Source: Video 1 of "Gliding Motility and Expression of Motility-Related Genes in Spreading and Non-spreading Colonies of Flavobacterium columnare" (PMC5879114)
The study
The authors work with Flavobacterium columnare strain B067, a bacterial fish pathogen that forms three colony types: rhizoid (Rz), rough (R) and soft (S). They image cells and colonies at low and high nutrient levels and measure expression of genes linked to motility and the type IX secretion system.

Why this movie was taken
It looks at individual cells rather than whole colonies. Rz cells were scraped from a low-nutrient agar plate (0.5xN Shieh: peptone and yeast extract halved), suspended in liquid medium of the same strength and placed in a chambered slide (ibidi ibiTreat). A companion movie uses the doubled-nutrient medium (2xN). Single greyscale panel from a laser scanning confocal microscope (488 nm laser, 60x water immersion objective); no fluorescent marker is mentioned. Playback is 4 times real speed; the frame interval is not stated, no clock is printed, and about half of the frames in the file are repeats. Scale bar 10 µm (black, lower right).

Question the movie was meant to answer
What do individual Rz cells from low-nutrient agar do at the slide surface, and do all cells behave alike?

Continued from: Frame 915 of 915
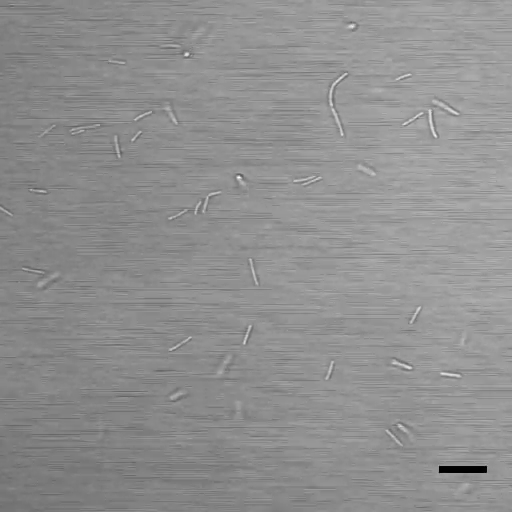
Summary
*F. columnare* cells lack flagella. In a relative, *F. johnsoniae*, gliding depends on surface adhesins that are exported by the type IX secretion system and moved by a proton-driven envelope motor. Its cells glide on glass at about 1.7 µm/s and only jiggle in place when nigericin disturbs the proton gradient (PMC8986121). If *F. columnare* works similarly, grip and drive together should decide whether a cell glides, pivots or stays put. Neither adhesins nor motor are visible here.

Real time is uncertain, so frame numbers mark the sequence. From frame 1 to 915 the filament, most of the upper-left cluster and several other rods held their places. The rod right of centre swung and slid until it lay beside its stationary neighbour by 677, then stayed. Loose cells tipped onto one end and changed height. A touching pair at upper left separated lengthwise, mainly before frame 437, and the vertical lower-right rod crept about 5 µm lengthwise, mostly after 321. The curved cell was touched by a neighbour around frames 105–165, lost it, regained it by 379 and kept it through changing angles. The short lower-left cell made the longest single-interval run, about 5 µm (815–869), then drifted back about 1 µm by 879. Differences in adhesion probably underlie this mixture. Sustained gliding was not established.

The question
The movie answers the question partly. It shows clearly that the Rz cells do not all behave alike. Held cells jitter within about 0.3 µm. Some rock about one pole. Seven tracked focused rods slid along their own axes: over 32 frames their mean-square displacement was roughly 10 to 60 times larger lengthwise than sideways, where a free slender rod should give about twofold at most. In three of them (one of the upper-left pair, the vertical lower-right rod and the rod beside the blurred lower-right cell) successive steps tended to keep direction.

It does not show what drives them. Short, reversing gliding fits, but so would thermal sliding by rods that the surface keeps from moving sideways. Blurred cells, including the one with the 5 µm run, tumble and reverse like free or loosely tethered cells. The companion movie shows a denser field of longer cells, and there is no non-motile control, so this behaviour cannot be attributed to low nutrients.

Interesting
1. The notched lower-left cell bends one way in frame 1, is straight at 437, bends the opposite way at 677 and is straight again at 915. It may be two daughters joined by a flexible junction. Bending is certain; the hinge is moderately likely, since a bent cell rolling about its axis could look similar. Membrane and cell-wall dyes, with longer imaging, would show a septum and any separation.

2. The touching upper-left pair in frame 1 lies roughly 11 µm apart at 437, having separated in opposite lengthwise directions. The lower rod then turns by about 60° (437–553) and moves about 3 µm more, with the same pole apparently leading (553–793). I am sure of the separation and moderately confident that it is propelled. Tracking many cells, with gliding mutants or a proton-motive-force inhibitor, would test this.

3. The curved cell and its neighbour go from a V (437) to side by side (495) to tip contact (677, 869), with their poles still close at 915. Flexible adhesion near the poles is possible; confidence is low for one pair. Adhesin labelling and adhesin mutants could test it.

